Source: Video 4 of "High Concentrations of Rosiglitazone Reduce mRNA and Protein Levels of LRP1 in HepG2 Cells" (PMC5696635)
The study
The authors treat HepG2 cells (human hepatocellular carcinoma line) with rosiglitazone (RGZ), a PPARγ agonist, and examine what it does to LRP1, an endocytic receptor, at the mRNA, protein and localisation levels.

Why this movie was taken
It belongs to the live time-lapse imaging. Cells were transiently transfected with Mini-LRP-IV-EGFP, a fluorescent LRP1 construct (green), and given vehicle or 30 µM RGZ for 22 h before filming. Deep red lysotracker (presumably the red) labels acidic compartments, including lysosomes. Blue is presumably a nuclear stain (dye not stated for live cells); grey looks like transmitted light. Single confocal z-plane, stated interval 3 min; 25 frames would be a little over 1 h. The file has no caption: by file order this is probably the RGZ-treated dish, but it could be the vehicle control. The last frame is only partly scanned, so its black area is not biology. Scale not given.

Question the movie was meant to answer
Where is the green construct relative to the lysotracker compartments, and does either signal change over time?

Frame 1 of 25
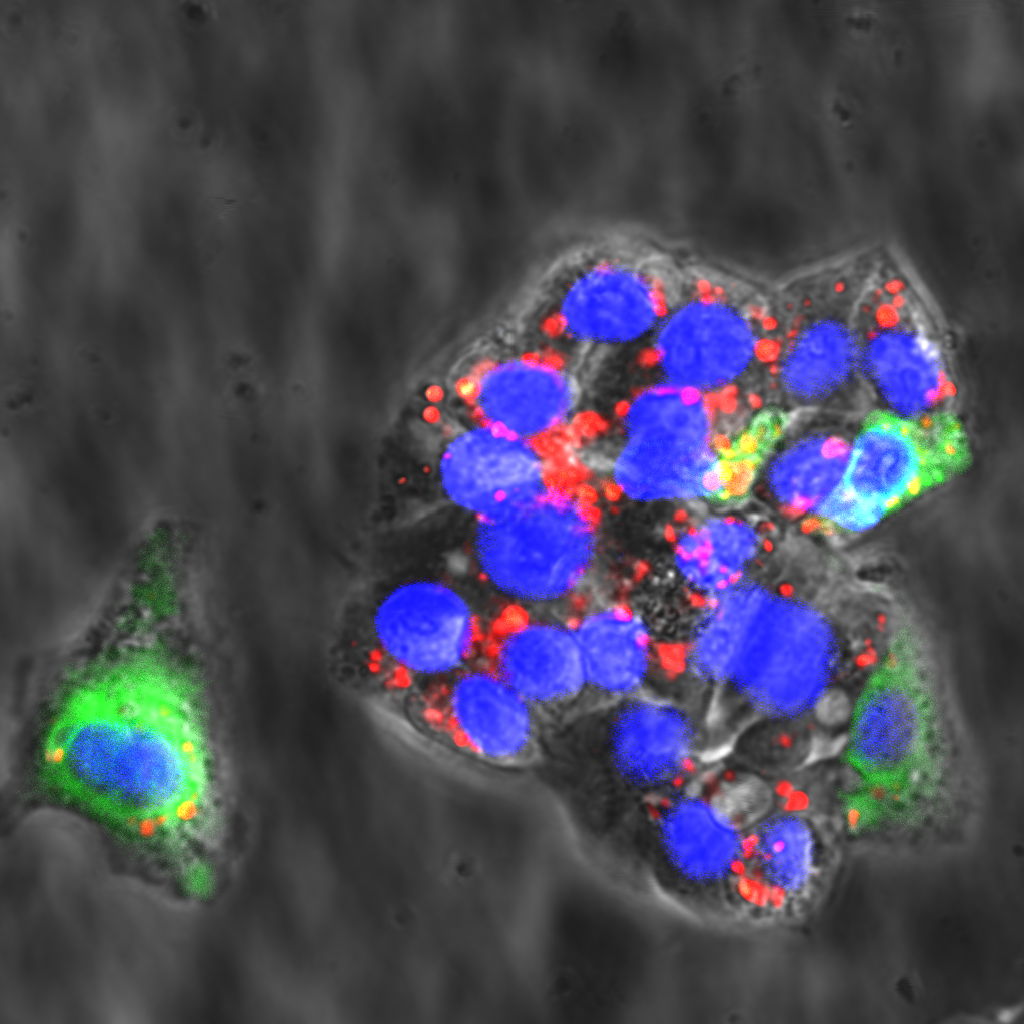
HepG2 cells are hepatocyte-like carcinoma cells that grow in tight islands, and here only a few of them, including one isolated cell beside the island, express the EGFP-tagged LRP1 mini-receptor, as expected from transient transfection. LRP1 is known to be made in the ER, processed in the Golgi and delivered to the plasma membrane. There it binds ligands and enters through clathrin-coated pits; most receptors recycle, while ligand goes on to lysosomes. The movie asks whether, after 22 h of treatment (probably RGZ), the receptor stays in this cycle or enters acidic compartments.

At the start, the isolated cell holds most of its receptor in a dense, nucleus-excluding cytoplasmic pool, probably ER, Golgi and endosomes, with no sharp surface rim. Only a few spots near its edge also carry lysotracker. Overlap is strongest in a small expressing region within the island, where receptor and acidic vesicles cluster together; the bright expressing cell at the island's margin has scattered double-positive spots. Untransfected neighbours keep abundant acidic vesicles, often packed beside nuclei, so these compartments do not depend on the construct.

Lysosomal receptor may be undercounted because EGFP dims in acid, and one frame cannot separate delivery from organelles merely lying close together.

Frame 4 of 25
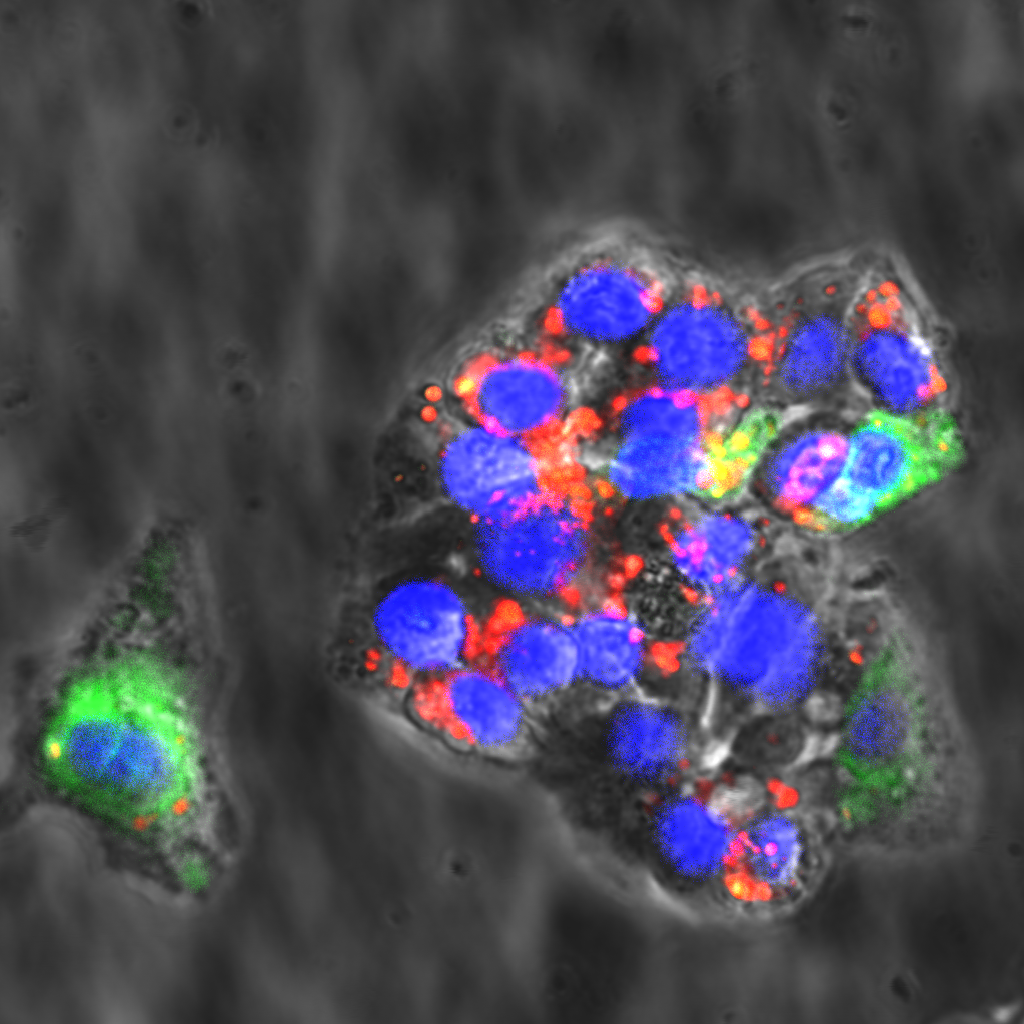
Over roughly 9 minutes the receptor's overall arrangement holds. The isolated cell, now resolved as probably binucleate, keeps its dense perinuclear pool, so no wholesale move into lysosomes is visible. Its receptor signal nevertheless drops by more than a quarter and its edge vesicles lose about half their lysotracker. The spread-out, weakly expressing marginal cell loses both signals too, while lysotracker brightens by about a fifth across the island. Nuclear outlines also shrink in many cells, so the focal plane has probably shifted, taking flat cells out of focus; real receptor loss cannot be read from this.

The clearest local change is in the cell abutting the bright expressing cell at the island's margin. Mostly within the first 3 minutes, lysotracker spreads from spots at the nuclear edge to patches across its nucleus, sparing darker areas, while the cell outline becomes rounder. Acidic vesicles may be gathering above or below the nucleus, or leaking lysosomes may be releasing dye in a stressed cell; one plane cannot decide.

In the small expressing region, receptor and lysotracker stay together. However, acidic vesicles in apparently untransfected cells also gain EGFP-channel signal, so autofluorescence, dye photoconversion or spectral spillover could contribute; this is weak evidence for receptor delivery.

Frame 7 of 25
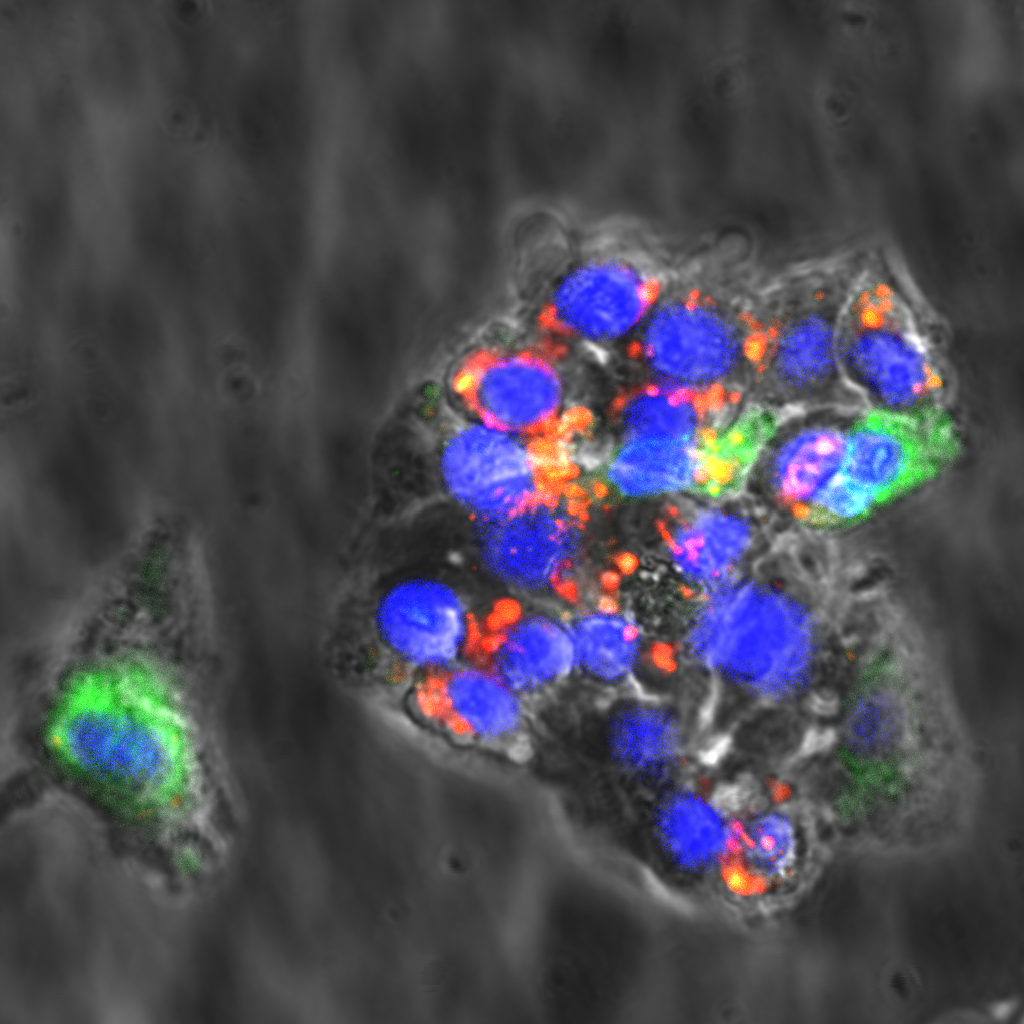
Acidic vesicles are losing lysotracker, most clearly at the island's edge and in the isolated cell. Two vesicles at one margin lose it one after the other while keeping faint EGFP-channel signal in place, so loss of acidity or dye bleaching fits better than the vesicles leaving the focal plane. Deeper clusters stay labelled but gain relative EGFP-channel signal, even in apparently untransfected cells; dye photoconversion or unmasked autofluorescence may contribute, so this is not evidence that receptor is arriving.

The isolated cell's receptor pool contracts and dims to about half its starting signal but stays perinuclear, and receptor also fades in the weakly expressing marginal cell. The bright marginal cell dims as well, most of all in the cytoplasm beyond its nucleus, and its double-positive spots lose their lysotracker. None of these losses is matched by transfer into lysotracker-positive vesicles. Bleaching or focus could explain them.

Two rounded blebs grow from the island's upper margin, probably where membrane detaches from the contractile actin cortex, suggesting stress, perhaps from light or treatment. In the rounded cell, the nuclear lysotracker patches hold their pattern over 9 minutes, favouring leaked dye bound in the nucleus over mobile vesicles.

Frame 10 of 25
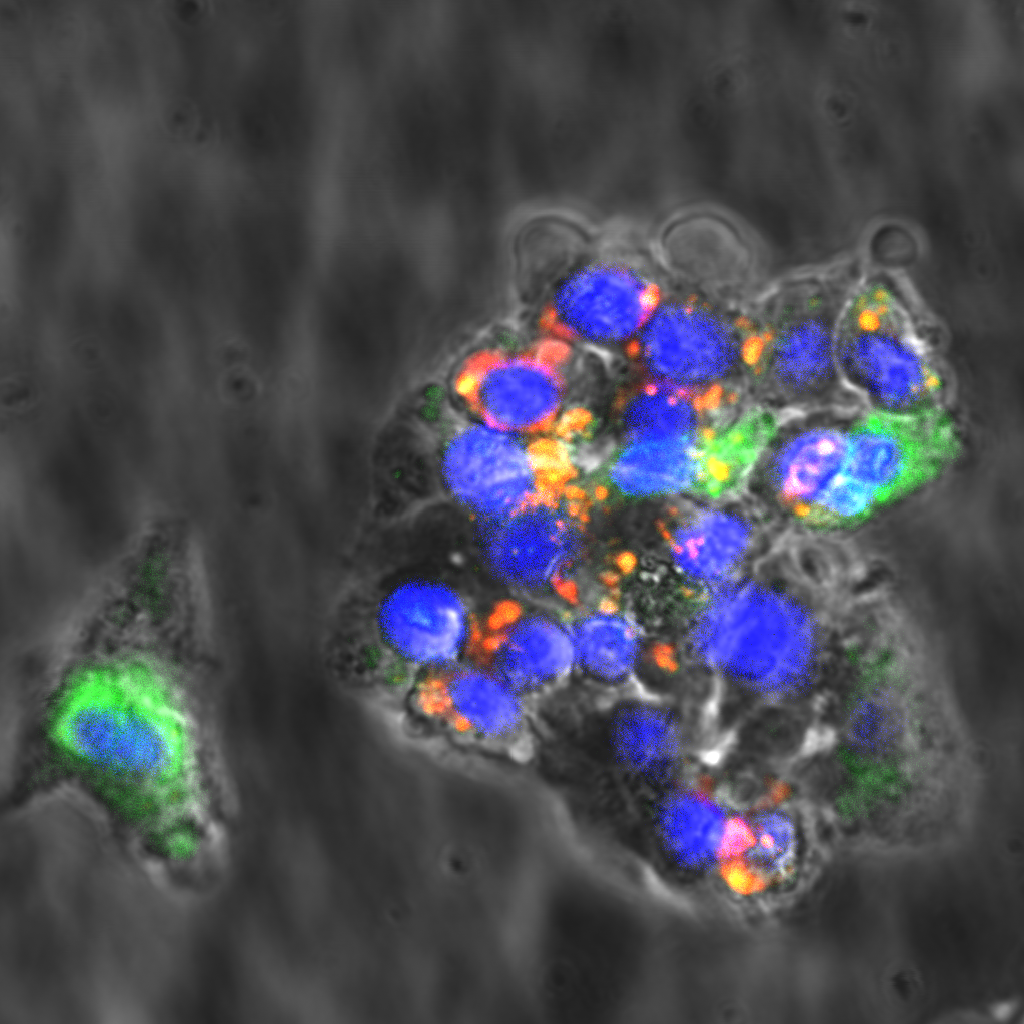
The stress response is spreading along the island's upper margin, where cells are blebbing harder. The small middle bleb gains a second lobe, then becomes one broad dome, while a new rounded bleb appears within 3 minutes at the adjacent corner. Blebs elsewhere usually expand for 10 to 30 seconds and retract over 1 to 2 minutes as a reformed cortex pulls them in [PMC4632591]. The first bleb is present at every 3-minute sample, so its cortex is probably not pulling it back, though repeated cycles could be missed. The blebs lack visible lysotracker and nuclear stain, so they appear to be filled mainly by cytosol.

Many small acidic vesicles keep fading, but smooth lysotracker-filled bodies appear beside the ring-stained nucleus and in a lower-margin cell. These may be swollen, fused lysosomes or pockets of leaked dye.

In the isolated cell, the receptor spot in the lower process draws inward while the process outline stays almost where it was, leaving a clear, receptor-poor bulge at the tip that is probably an early bleb. Its perinuclear receptor recovers by less than a tenth, as it also does in the weakly expressing cell, and remains near half its starting level; focus could explain this. Lysotracker overlap is almost gone, so delivery to acidic compartments is still unsupported.

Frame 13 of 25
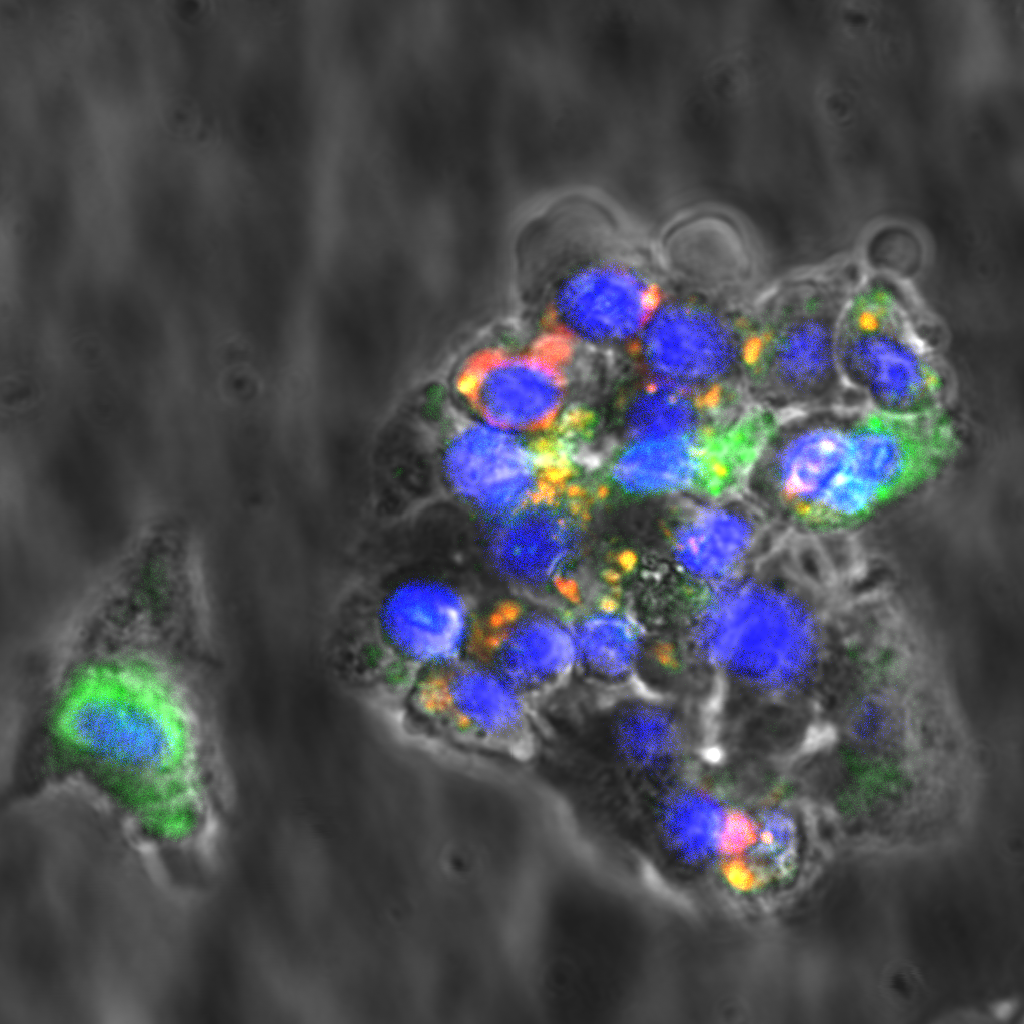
Small acidic vesicles across the island keep losing lysotracker, while their EGFP-channel signal persists or gains relative weight. This is clearest in the central cluster and beside the lower-margin nuclei. Rising lysosomal pH could do both, releasing the dye and restoring EGFP fluorescence quenched by acid. However, apparently untransfected cells shift in the same way, and LysoTracker Red is known to photoconvert to a green product [cited in PMC11543600], so this deep red dye may do something similar; autofluorescence also remains possible. Much of the loss falls in one 3-minute step shared by separate cells, so focus or illumination probably contributes. The smooth bodies and the cytoplasm around the ring-stained nucleus hold lysotracker better, although simple bleaching may show less where dye is abundant. Nuclear dye also fades in an interior cell and, more weakly, in the rounded cell.

The first marginal bleb expands stepwise into a broad dome while its two neighbours change little, again suggesting that its cortex is not recovering.

In the isolated cell, the receptor spot in the lower process reaches the cell body and joins a broader receptor-bearing lobe. The process outline hardly retreats: organelle-bearing cytoplasm withdraws inside it, leaving a larger receptor-poor bulge at the tip, as expected where membrane has separated from the contracting cell body. Lysotracker does not rise there, so lysosomal delivery remains unsupported.

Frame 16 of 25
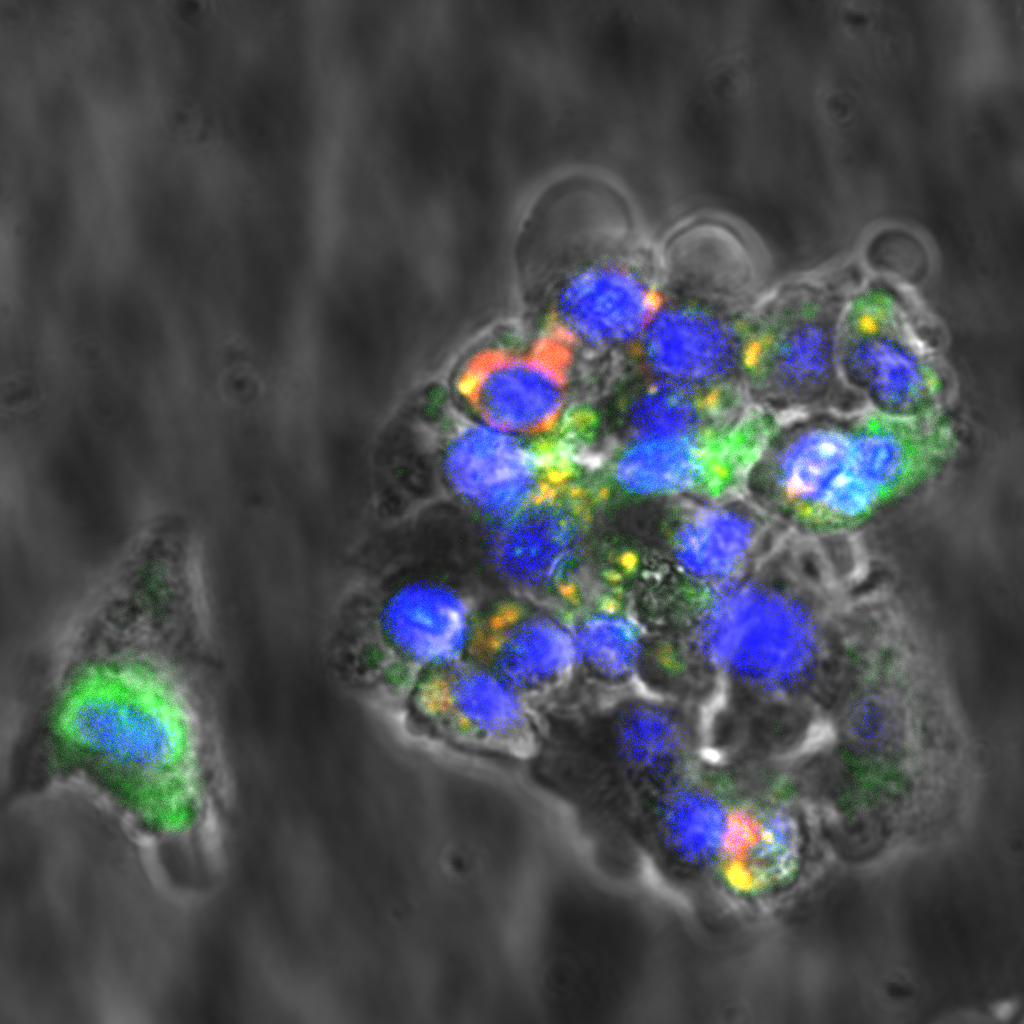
Cortical failure is spreading beyond the island's upper margin. The largest bleb keeps swelling over these 9 minutes into a taller, sharply outlined dome, while its two neighbours grow only slightly. Shallow rounded bulges now also show along the lower margin. In the isolated cell, the receptor-bearing cytoplasm has almost stopped withdrawing, and the receptor-poor bulge it left at the tip of the lower process persists with a clearer rounded rim, so it is behaving as a stable bleb. Sustained swelling without retraction suggests the cells are struggling to control cortex tension or volume, but does not itself show death.

Small acidic vesicles keep losing lysotracker relative to the EGFP channel. The interior cell's nuclear dye is nearly gone. By contrast, the smooth body beside the ring-stained nucleus lengthens and stays strongly labelled, so dye is probably redistributing within that stressed cell, although a small focal shift could contribute.

The isolated cell's receptor remains perinuclear with almost no lysotracker overlap, so lysosomal delivery is still not seen.

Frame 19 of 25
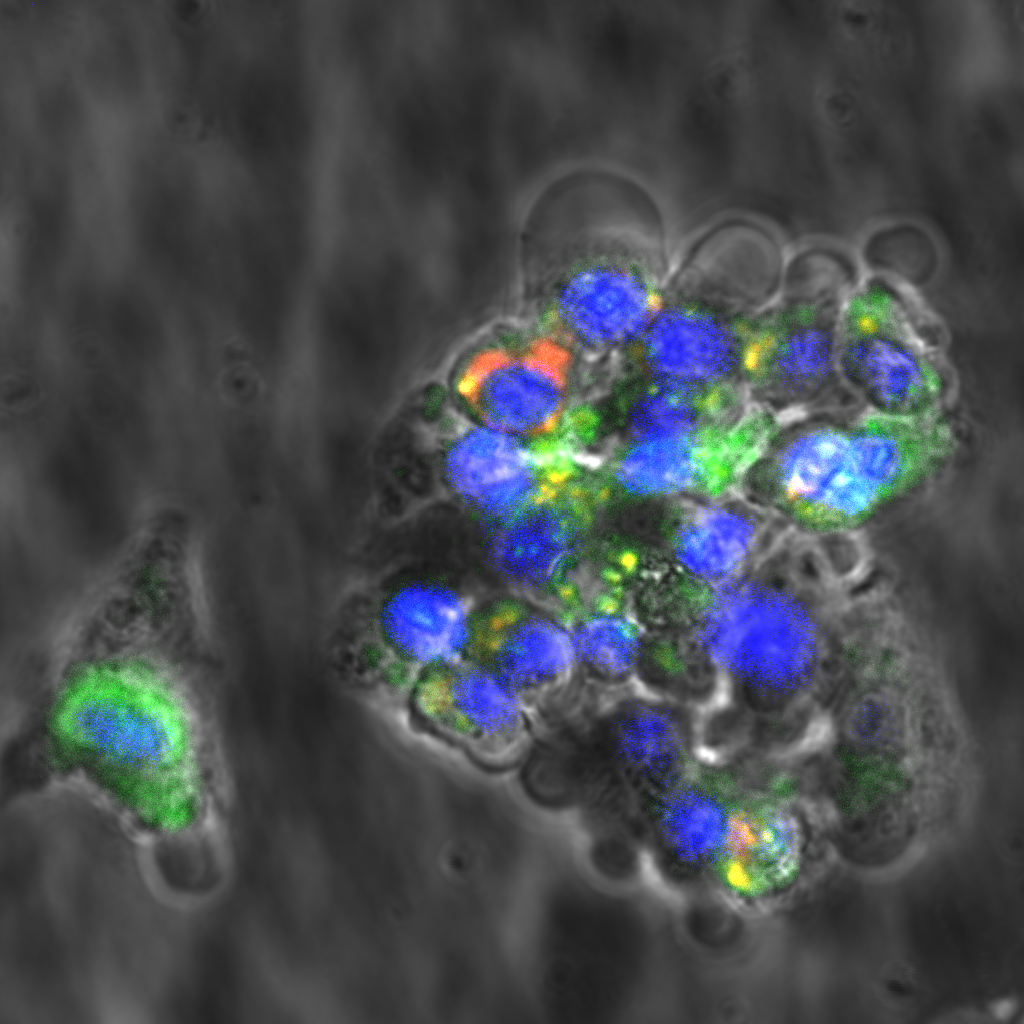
More cells are now losing cortical control. Between the second and third upper-margin blebs, a new one rounds up within a single 3-minute step and persists. Along the lower margin, shallow bulges become distinct blebs, and the isolated cell's process tip also rounds into a sharper one. Cytosolic pressure is probably lifting membrane wherever its cortical attachment weakens. The largest bleb broadens at its base but hardly grows taller, so its expansion may be slowing. Receptor-bearing organelles stay out of the isolated cell's bleb, as expected if mainly fluid enters.

Lysotracker loss now reaches the bodies that had resisted it: the lower-margin cell's smooth body dims and shrinks, and the ring-stained cell loses its elongated extension and part of its perinuclear rim. The lengthening noted earlier was therefore not sustained; bleaching, dye loss or a focal shift could explain the reversal.

The isolated cell's receptor still lies around its nuclei with little lysotracker overlap, giving no sign of lysosomal delivery.

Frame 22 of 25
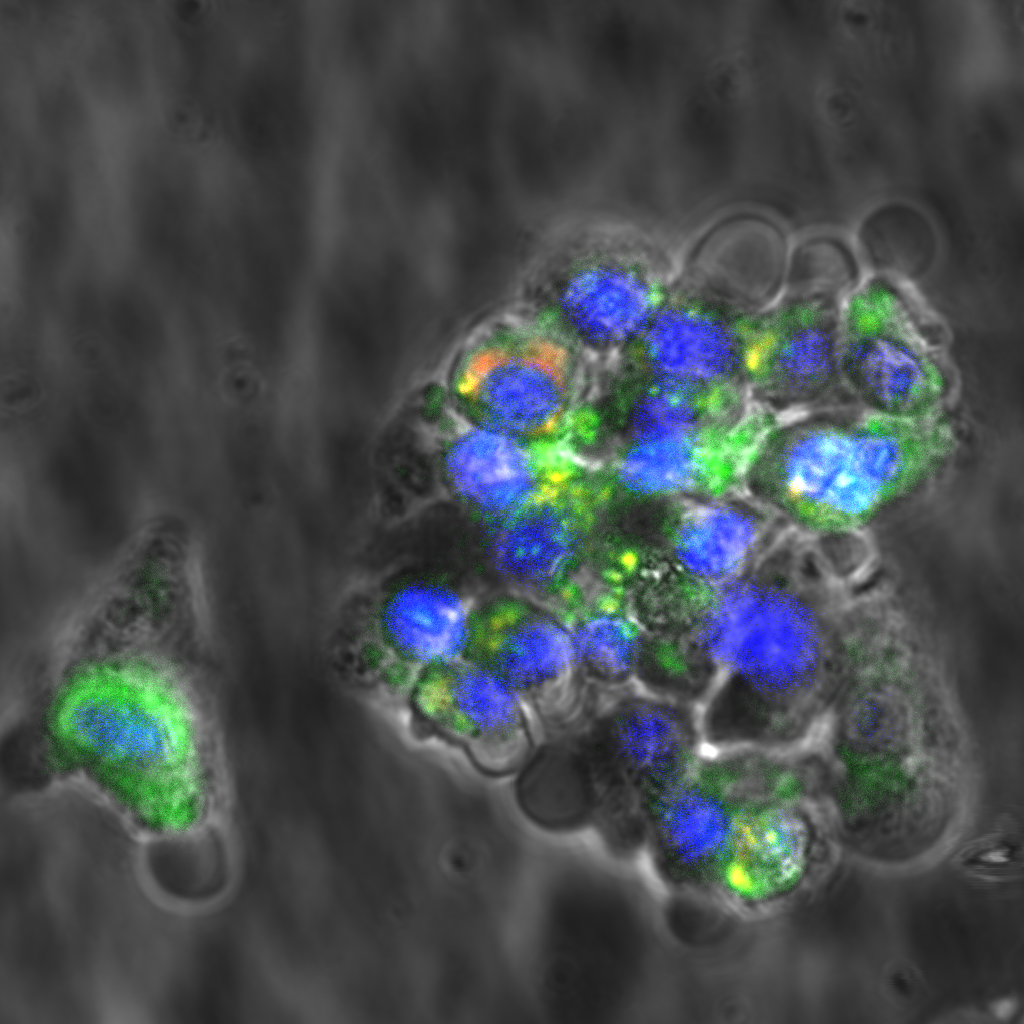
The cell with the largest upper-margin bleb has probably lost its membrane seal. Its dome fades to a faint outline near its former size in the first 3 minutes, then vanishes, leaving a low granular cap over the nucleus. Actin-driven retraction would pull in a sharp edge; fading in place better fits rupture or leakage of cytosol, which erases the optical contrast with the medium. In necrotic death elsewhere, blebbing culminates in such rupture [PMC3513597], so necrotic-type death is likely, but no permeability dye confirms it. A vesicle beside that nucleus also loses lysotracker while keeping EGFP-channel signal, but it was already fading beforehand and a vesicle in the corner cell, whose bleb stays intact, fades alongside it, so this loss is not evidence of rupture.

Elsewhere blebs still enlarge: a lower-margin bleb swells, the isolated cell's bleb widens slightly, and a rounded, organelle-poor compartment expands between cells beside the largest nucleus.

The ring-stained cell loses more lysotracker and the lower-margin smooth body nearly all of it, through leakage, pH loss or bleaching. The isolated cell's receptor stays perinuclear, with no visible lysosomal transfer.

